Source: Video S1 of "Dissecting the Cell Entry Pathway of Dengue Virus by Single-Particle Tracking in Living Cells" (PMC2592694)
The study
The authors add fluorescently labelled dengue virus (serotype 2, strain PR159 S1) to living monkey kidney cells (BS-C-1) at 37°C and track single particles together with fluorescent markers of the cell's uptake machinery.

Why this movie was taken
It is an example track of one particle at a cell expressing a clathrin marker; no inhibitor is mentioned. Green is clathrin light chain fused to eYFP (LCa-eYFP), which labels clathrin-coated pits and vesicles. Red is DiD, a lipophilic dye in the viral membrane; it is largely quenched in intact particles, though single ones can still be detected, and brightens if the viral membrane fuses with a cell membrane. A white circle marks the tracked particle. Single panel, two-colour overlay with black side borders. Clathrin experiments were recorded at 2 frames per second; playback is 15× real time. No clock or scale bar is visible in the first and last frames, and the total duration is not stated.

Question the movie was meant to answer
How does the circled particle move over time, and how do its position and motion relate to the clathrin signal?

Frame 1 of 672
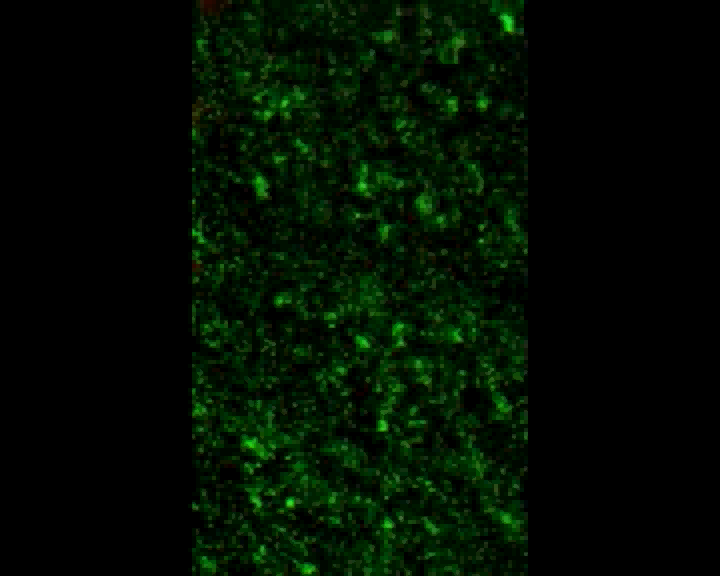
The BS-C-1 cell is running its ordinary clathrin uptake, with no tracked virus yet marked. LCa-eYFP is built into clathrin coats, so the scattered puncta across the cell are probably coated pits and vesicles at different stages of assembly, with some larger patches that could be clustered pits or clathrin on endosomes or Golgi-derived membranes. The dimmer haze between them fits unassembled clathrin in the cytosol, plus noise.

In mammalian cells generally, adaptors recruit clathrin triskelia to the plasma membrane, the lattice curves around cargo, dynamin cuts the neck, and the coat is shed within seconds, a cycle of roughly a minute. Dengue virus is too small to force its own way in: its envelope protein binds surface attachment factors, and it must reach a coat, by drifting into an existing pit or having one form beneath it. Endosomal acid later triggers envelope-driven fusion, which would dilute DiD and make it brighten.

The experiment asks which route to clathrin this particle takes. No circled particle is visible here, and DiD is limited to faint signal at the field's edge, which cannot be assigned to a virion. So the frame shows the clathrin landscape before any identifiable encounter, and no sign of fusion.

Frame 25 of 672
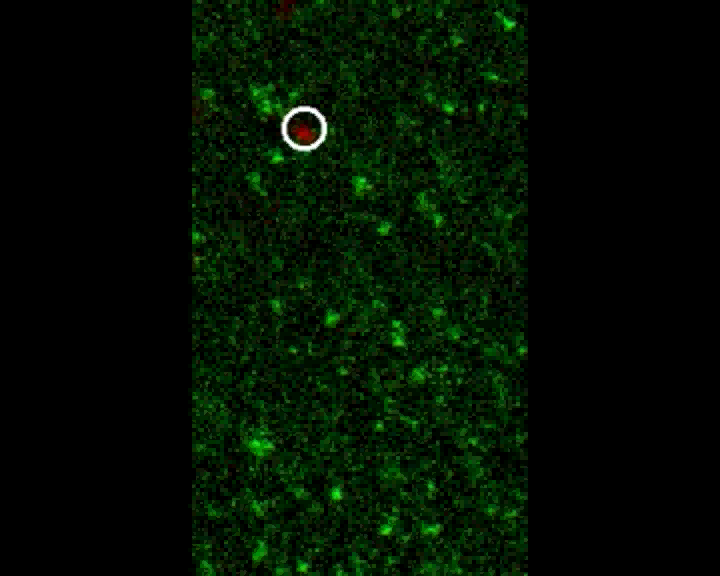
A dengue particle has now landed on or near the cell surface and is travelling without a clathrin coat. The circled DiD spot first becomes trackable beside the clathrin-rich cluster, skirts it, then moves into a clathrin-poor stretch of membrane and nearly stops. LCa-eYFP does not build up with it at any sampled point, and the particle leaves the nearby pits behind while they stay roughly in place.

This is what a virion loosely held by mobile attachment molecules would probably do, sliding laterally until it meets a pit that can capture it. Active transport is not excluded by such a short path. Passing close to clathrin evidently was not enough for capture, perhaps because those pits were full, already closing, or never contacted.

The particle's sudden appearance suggests arrival into focus from the medium, not fusion: its DiD shows no sustained brightening afterwards. Fainter, fleeting DiD spots elsewhere may be other virions drifting past.

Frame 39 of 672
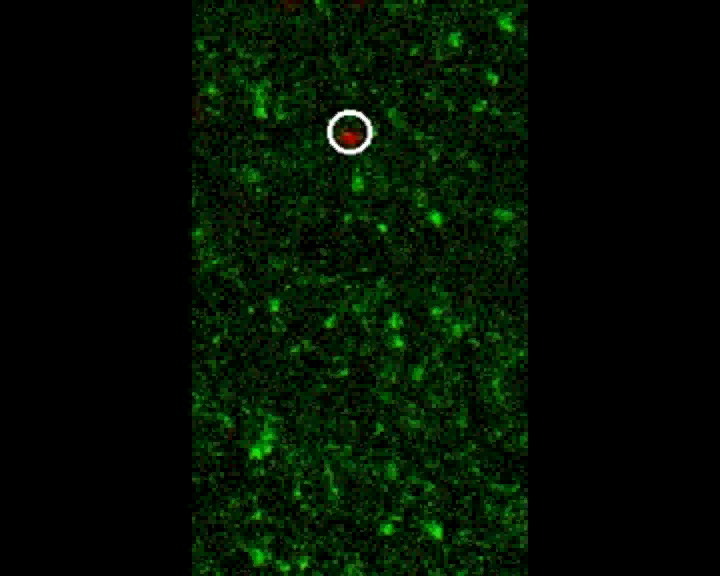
The dengue particle is still searching the surface without a coat, and its pause has proved temporary. It first edges back beside the clathrin-rich cluster and lingers there with little net movement, then drifts away and turns toward another pit, covering most of its distance in the second half of the interval. At 2 exposures per second, this spans roughly 7 s.

Such a pause, reversal and irregular step fit a virion diffusing while bound to mobile attachment molecules, perhaps slowed by brief contacts or the cortical actin meshwork. Motor-driven transport would more often give a sustained, directed run, though this track is too short to settle it.

LCa-eYFP overlaps the particle's edge only fleetingly, within the noise, so no coat is forming around it. A small clathrin spot appears beside the cluster, but the particle leaves it behind. The next pit remains separate from the virion. DiD merely flickers, giving no sign of fusion.

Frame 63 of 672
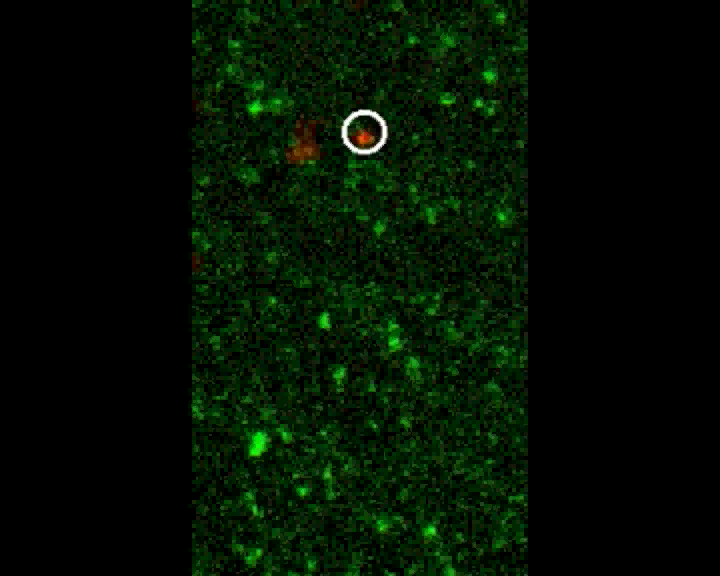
The dengue particle is now wandering within a small patch of membrane and is still uncoated. Over roughly 12 s it steps toward the nearby pit, backs off, then shifts from side to side, ending close to where it began. Steps this irregular with so little net progress fit a virion diffusing on mobile attachment molecules, perhaps corralled by cortical actin or repeated weak binding, and they weaken the case for motor-driven transport.

The neighbouring pit does not vanish. It loses about half of its LCa-eYFP and shifts slightly toward the patch the virion is exploring, so a weaker but persistent clathrin structure still lies within a few steps of it. Partial disassembly or a small change of focus could explain the dimming. Slight LCa-eYFP overlap with the particle comes and goes; the overlap in the latest frame is too brief to call capture.

A broad, irregular DiD patch suddenly appears nearby. With no tracked spot preceding it there, it is more likely a viral clump or dye-bearing debris drifting into focus than fusion. The circled particle remains separate and compact, with no sustained brightening.

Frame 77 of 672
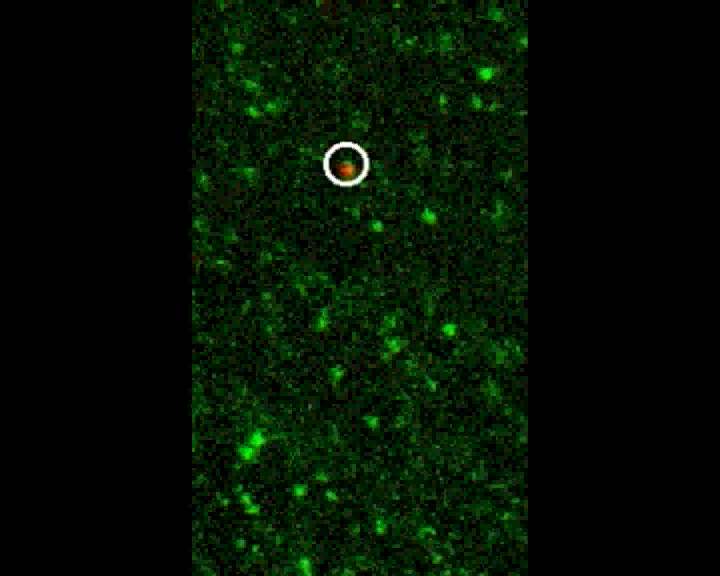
The dengue particle's wandering ends as it meets clathrin: it stops and LCa-eYFP appears on it. It takes its last large steps in the first 3 to 4 s, then becomes almost immobile. The weakened neighbouring pit has been shifting toward this spot and can be followed into it. LCa-eYFP lies first along one side of the arriving virion and then coincides with it, at a level well above the local background in every later frame.

This sequence fits a virion diffusing into a pit that was already there, the route described for dengue virus in other work (PMC2947997), better than a coat forming from nothing beneath it. A new coat starting right beside the fading pit cannot be wholly excluded, because the two would not be resolved. DiD bleed-through does not explain the overlap: the particle was just as bright in DiD while it wandered, without this signal.

The irregular DiD patch fades within about 2 s, supporting passing debris or a viral clump rather than fusion. The tracked particle's DiD shows no lasting brightening.

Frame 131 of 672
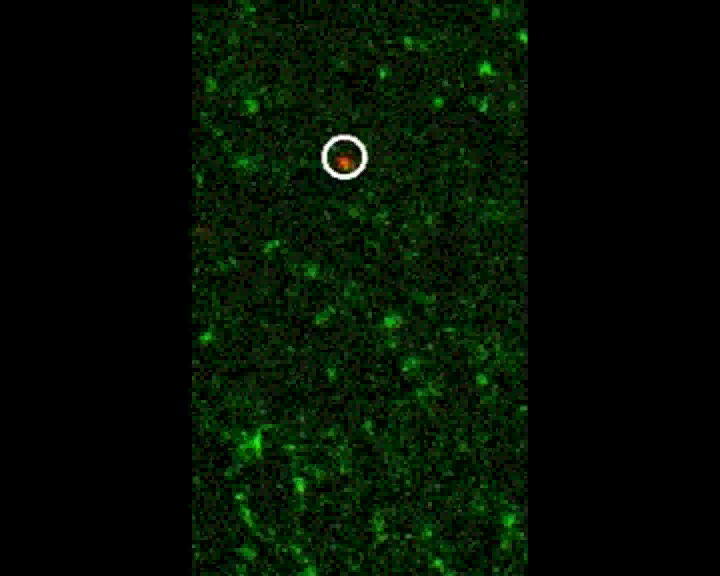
The dengue particle stays almost immobile for about 27 s with clathrin on it. LCa-eYFP climbs for the first 8 to 13 s, to about the level of an ordinary pit in this field, then falls by nearly half by the end. Averaged over several seconds it is a compact spot centred on the virion, and comparable sites around it show nothing similar. The virion is therefore probably sitting in a coated pit whose coat first grew and is now shrinking. The shared arrest and clathrin gain strengthen the case for capture.

The decline is gradual. In BSC1 cells a pit forms in 35 to 65 s, and the uncoating of mammalian coats takes 6 to 10 s (PMC2731173). Slow loss could mean partial disassembly, an abortive coat or a slow move out of focus, so uptake is not yet shown.

The virion creeps slightly, and the clathrin field shifts a little the same way, so part of that is drift of the cell or stage. Clathrin turns over around it: the two closest bright pits lose their LCa-eYFP, while other spots persist or appear farther away. DiD stays compact and steady, without the lasting brightening expected from fusion.

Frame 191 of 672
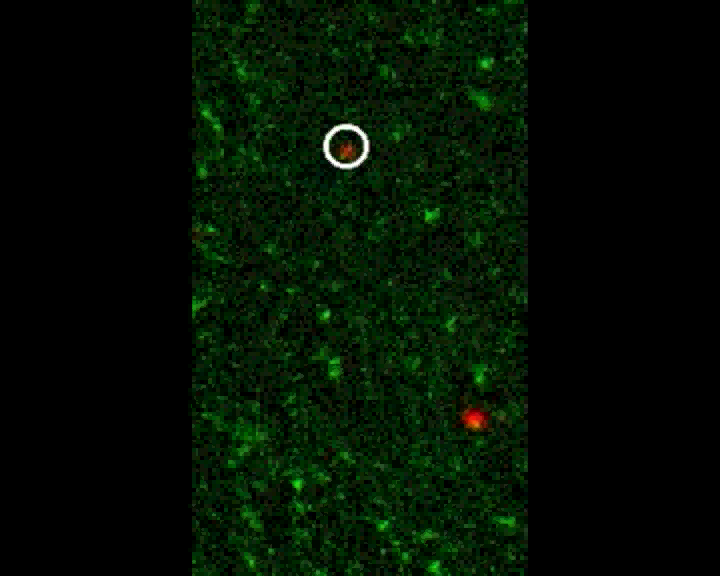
The dengue particle stays held almost in place for another 30 s or so while its clathrin fades away. Weak LCa-eYFP, about half or less of its peak, remains centred on the virion for most of the interval and is nearly gone at the end. The association has then lasted about a minute, close to the lifetime of an ordinary coated pit. Loss of the coat after uptake, disassembly of an abortive pit, and slow loss of focus all fit. The virion makes no inward or sideways step as the signal goes, so the movie does not say whether it is still at the surface. Much of its slow creep is shared by the surrounding clathrin and is drift.

Clathrin turnover continues elsewhere: new spots appear to one side of the virion and weaken again, while a large, distant cluster persists and then becomes diffuse.

A much brighter DiD particle arrives far from the tracked virion. A faint, smeared spot crosses the field over about 2 s, and a bright spot then settles nearby, as an aggregate or dye-rich particle landing would; a fusion flash from a resident particle is less likely. The tracked virion's own DiD ends slightly dimmer, giving no sign of fusion.

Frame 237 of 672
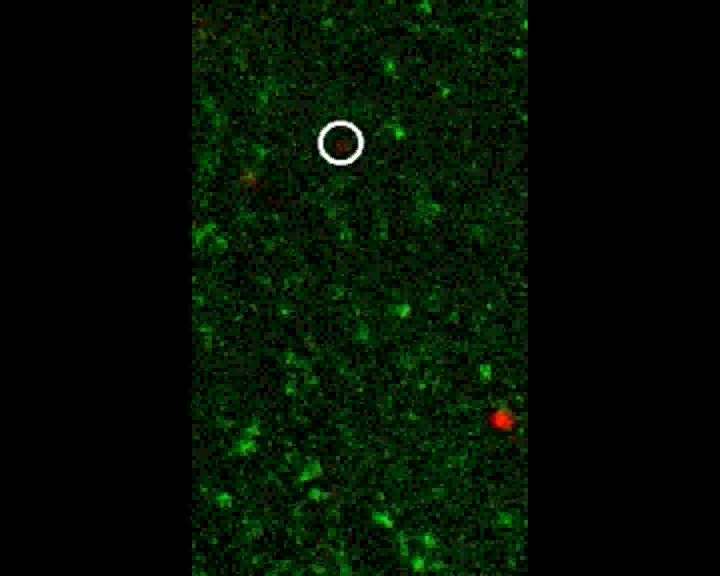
The tracked spot seems to come apart into two dengue particles just as its clathrin disappears. Within about 5 s its DiD falls to about half, and a second spot of similar brightness emerges beside it and moves off; together they carry roughly the DiD the single spot had. Bleaching or focus would not produce the second spot, so two virions lying together, now separating, fit best, although a passing particle coinciding with dimming is possible. Which of the two was in the coat cannot be told.

The circled particle stays put, about 80 s after it first stopped, and no LCa-eYFP is left on it. It may remain on the surface after an abortive coat, or lie in an uncoated vesicle just beneath; the movie has no marker to separate these. A separate clathrin spot strengthens close by, so local coat-building continues. There is no fusion-like brightening.

The departing particle wanders in irregular steps, ending with slight LCa-eYFP overlap too brief to call capture. The bright particle approaches a persistent clathrin spot, retreats, then shifts sideways and slows. Such wandering fits particles exploring the surface on mobile attachments, although motion inside the cell remains possible.

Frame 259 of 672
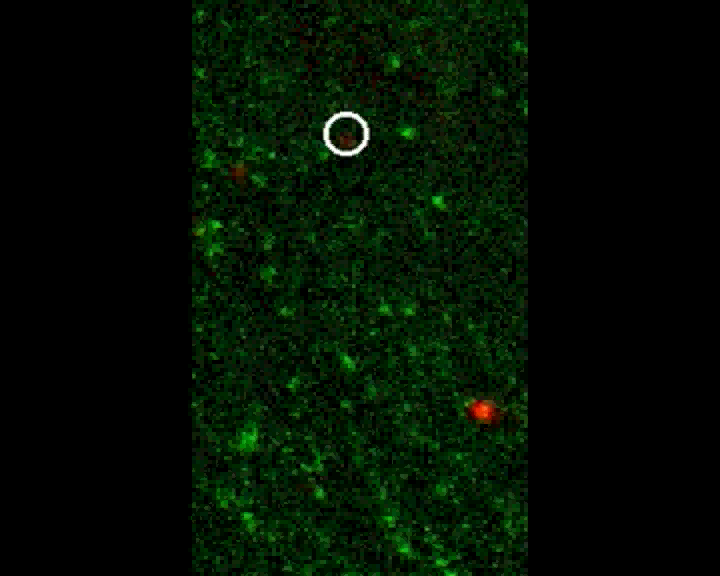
The dengue particle is held in place without clathrin for another 11 s. It creeps slightly, but the clathrin field around it shifts the same way by a similar amount, so most of this is drift of the cell or stage. The nearest persistent pit dims and recovers without reaching it. Farther away, a diffuse clathrin patch condenses into a brighter, compact spot, probably a maturing coat, so coats still form elsewhere.

The fainter mobile DiD particle hovers beside small clathrin spots, but its overlap is lost, which argues against capture at the last contact. The bright one still jiggles and drifts back, losing its neighbouring clathrin spot.

A broad, hazy DiD disc appears suddenly beyond the tracked virion, then spreads and fades within seconds. An out-of-focus particle drifting past fits best; dye spreading after fusion at the surface is less likely without a compact precursor. The tracked virion stays dim, with no sign of fusion.

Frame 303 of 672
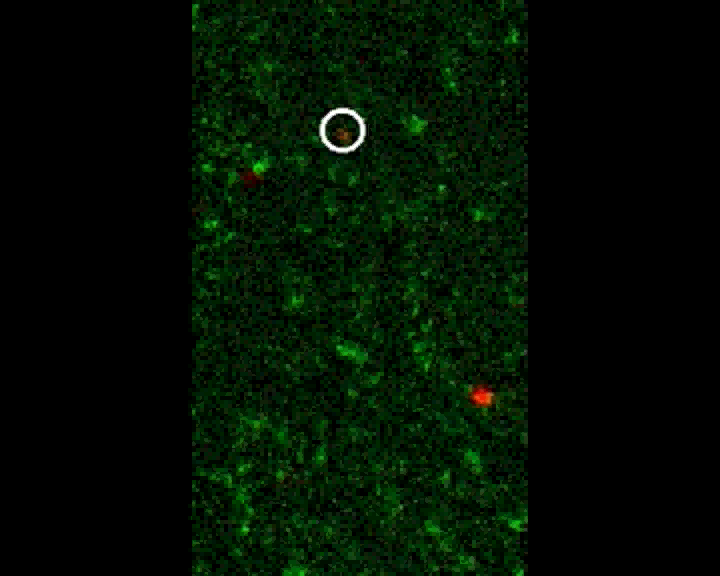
The dengue particle stays held without clathrin for another 22 s or so, bringing its near-arrest to almost two minutes. It creeps slightly, but the clathrin field moves by as much, so little of this need be its own. The nearest clathrin spot dims, recovers and broadens without bridging the gap. The particle's faint LCa-eYFP overlap is a little clearer in the latest frame, but one flicker at noise level does not show a coat starting. Its DiD recovers slightly and slowly and stays compact, more like a small change in focus than the lasting jump expected of fusion.

The fainter mobile DiD particle moves back and forth among clathrin spots, touching one or two and leaving again. Repeated contact without retention suggests that capture takes more than proximity, perhaps a receptor or adaptor link, though these spots may lie at a different depth. The bright particle now only jiggles, so it too has become confined.

Farther away, a compact clathrin spot elongates, briefly resolves into two, then looks elongated again, probably neighbouring pits or clathrin on a moving endosome. The hazy DiD disc is gone, supporting a passing out-of-focus particle.

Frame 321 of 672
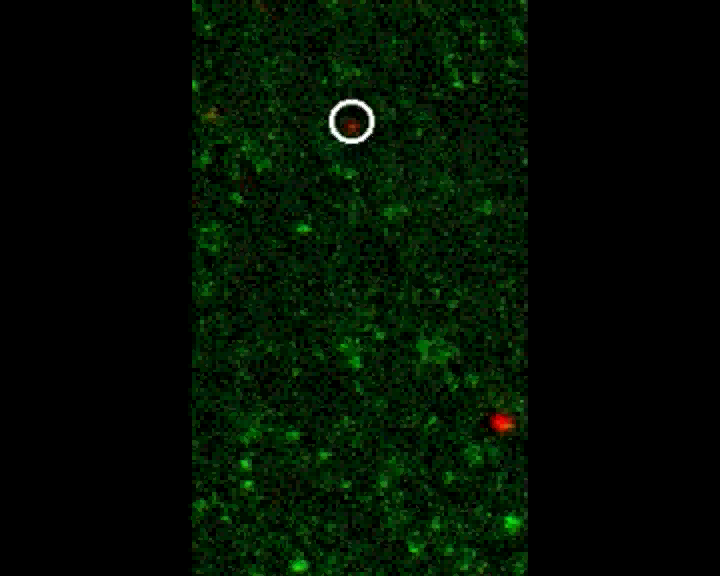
The dengue particle stays held and uncoated for another 9 s, shifting gradually toward the nearest clathrin spot. The surrounding clathrin shifts the same way by roughly half as much, so part of this is drift and only the remainder is the virion's own. That spot shrinks and almost vanishes before the gap closes, by uncoating, disassembly or loss of focus. The virion's earlier flicker of LCa-eYFP did not grow, confirming it was not a coat starting. Its DiD recovers a little further, gradually, which is not the abrupt, lasting rise expected from fusion.

The fainter DiD particle resolves into two: a dim spot stays near the clathrin patch while a second moves off within a few seconds, at times overlapping weak LCa-eYFP. Two virions that had been close together fit best; division of a dye-bearing endosome is possible. Earlier back-and-forth motion may therefore have mixed two particles.

The bright particle makes a short step early on, then jiggles again, so its confinement was temporary.

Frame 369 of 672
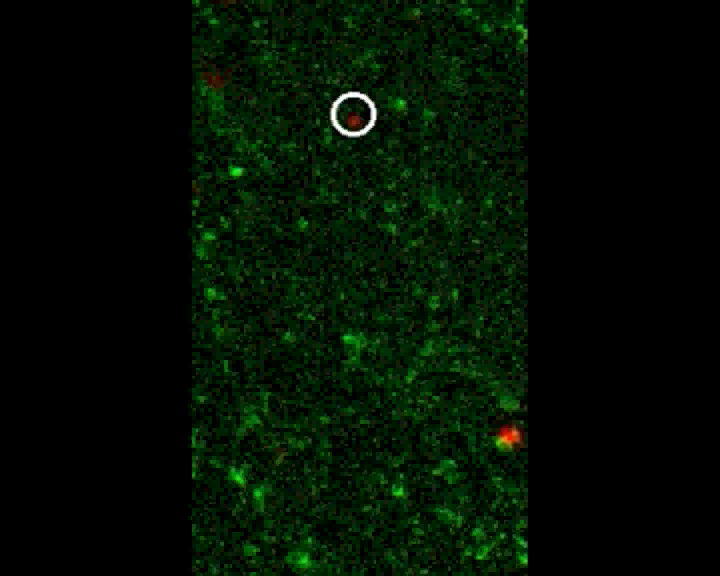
The dengue particle stays held and uncoated for another 24 s, extending its near-arrest to about two and a half minutes. It creeps only slightly, as the clathrin field around it does, and gathers no lasting LCa-eYFP. Two new clathrin spots emerge to one side of it before mid-interval and persist, and the nearer one strengthens, probably as an assembling pit. The local membrane evidently still supports coat formation, but this coat is not on the virion, which has already had and lost a clathrin signal of its own. Its weak, compact DiD gives no sign of fusion.

The bright DiD particle shifts slowly in irregular steps, and LCa-eYFP appears at its edge, fades, then returns more strongly. The off-centre overlap argues against simple DiD bleed-through and suggests contact with a neighbouring pit or clathrin-bearing endosome; capture would require them to move together. A fainter DiD spot disappears and reappears near its earlier site, possibly by changing focus, and its clathrin overlap again fails to last.

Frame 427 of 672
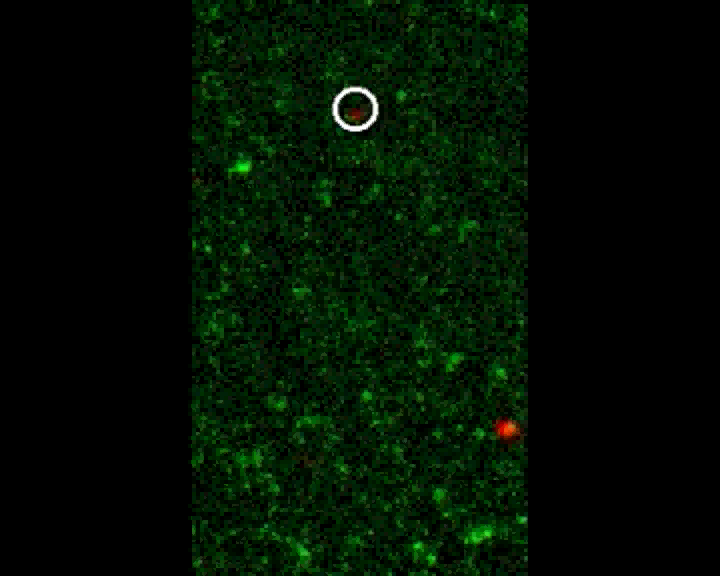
The dengue particle stays held and uncoated for another 29 s, extending its near-arrest to about three minutes. The clathrin spot that had strengthened beside it lasts about 9 s more, fades within 2 or 3 s, and a weaker one reappears near that site at the end. The first was probably a short-lived or abortive pit, or one that uncoated or left focus. The virion creeps slightly, but the clathrin around it shifts by about the same amount, so drift explains most of this. Its DiD stays weak and compact, with no sign of fusion.

The bright DiD particle loses its adjacent LCa-eYFP over the first 10 s, then steps away and wanders back and forth. Its DiD persists without the clathrin, so their overlap was probably a passing contact with a neighbouring pit, although uncoating after uptake cannot be excluded. A separate, hazy DiD patch drifts gradually out of view, as a loosely held or out-of-focus particle might.

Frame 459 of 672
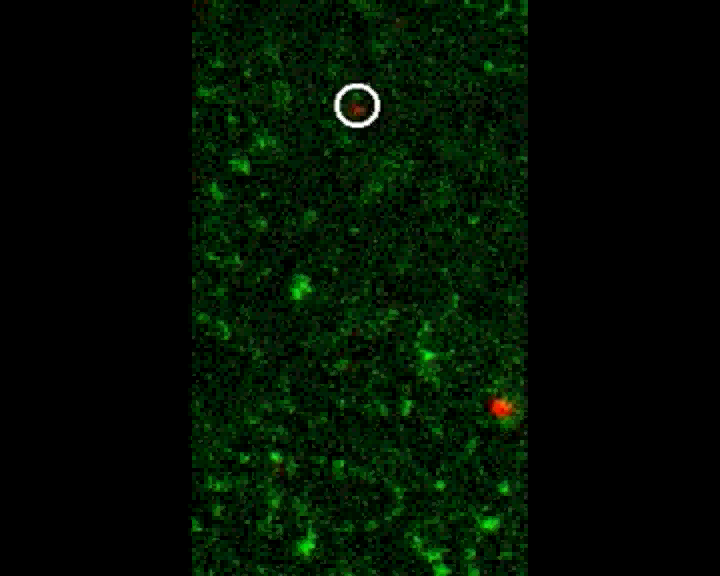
The dengue particle stays held for another 16 s, taking its near-arrest past three minutes, and a clathrin spot now sits almost touching it. LCa-eYFP lies consistently on one side of the virion, clearest midway, but it forms a separate spot beside the DiD and not one centred on it. A neighbouring pit assembling next to the virion fits best; a new coat on the virion would need to coincide with its DiD, and the LCa-eYFP there rises only a little. The small spot that had reappeared farther to one side is lost early. The virion's DiD shows no fusion-like brightening.

The bright DiD particle gives a clearer test of capture. It moves gradually at first, takes most of its step within about 2.5 s, then slows, while a clathrin spot at its edge stays behind. The spot then fades. Because the two do not move together, this was probably contact with a neighbouring pit, not uptake into it.

Elsewhere, a faint clathrin patch strengthens late, so coats probably keep assembling.

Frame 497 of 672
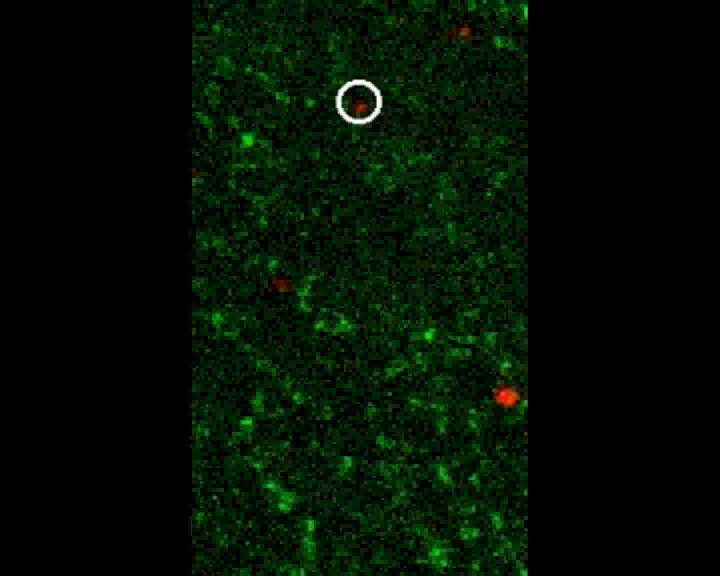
The dengue particle stays held and uncoated for another 19 s, making its near-arrest about three and a half minutes. The clathrin spot beside it fades over the first 10 s without coming to overlap it, so it was probably a short-lived neighbouring pit. A brief LCa-eYFP flicker on the virion's other side, about midway, does not last. Its DiD stays compact, without fusion-like brightening.

Another faint DiD particle behaves very differently. It appears among small clathrin spots, lingers for about 3 s, then crosses the membrane within a few seconds and stops beside a fading clathrin patch, having passed close to it. If this is one particle, the abrupt run fits a brief loosening of its tether or a short transported step; the sampling cannot separate them. It gains no lasting clathrin signal.

A third particle enters slowly from the field's edge, with weak, intermittent LCa-eYFP overlap. The bright one shifts, then jiggles, still without a coat moving with it.

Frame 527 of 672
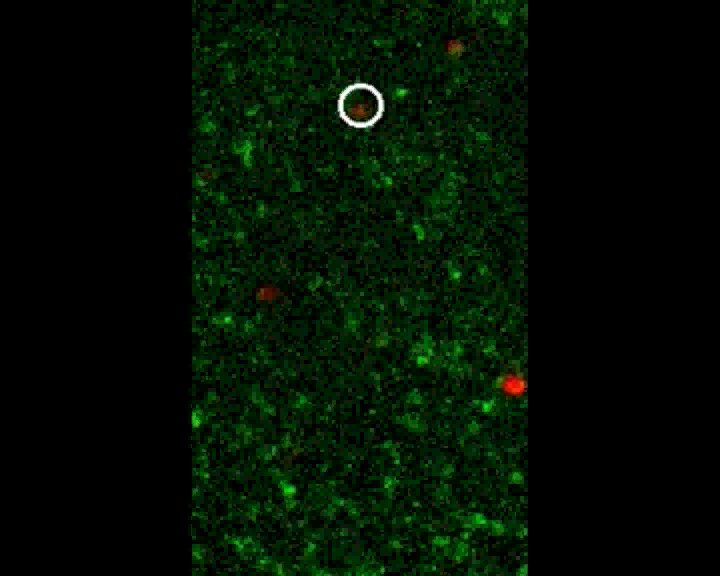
The dengue particle stays held for another 15 s, taking its near-arrest to about three and three-quarter minutes, but a new clathrin spot is emerging close beside it. The spot is faint by about 4 s, clear by midway, and holds its place to the end, as an assembling pit would. It is still separate from the virion, which barely moves. LCa-eYFP on the virion reaches no more than its earlier flickers, so no second coat is forming there, and DiD shows no fusion-like brightening.

The faint DiD particle that had stopped by the clathrin patch edges back toward it, then a spot appears displaced the other way while a weaker one briefly remains. Two particles swapping visibility explain this as well as one quick step, which also weakens the earlier "abrupt run".

The bright particle gains LCa-eYFP overlap for a few seconds, then mostly loses it. The third particle creeps inward, its overlap still intermittent, so neither shows stable capture.

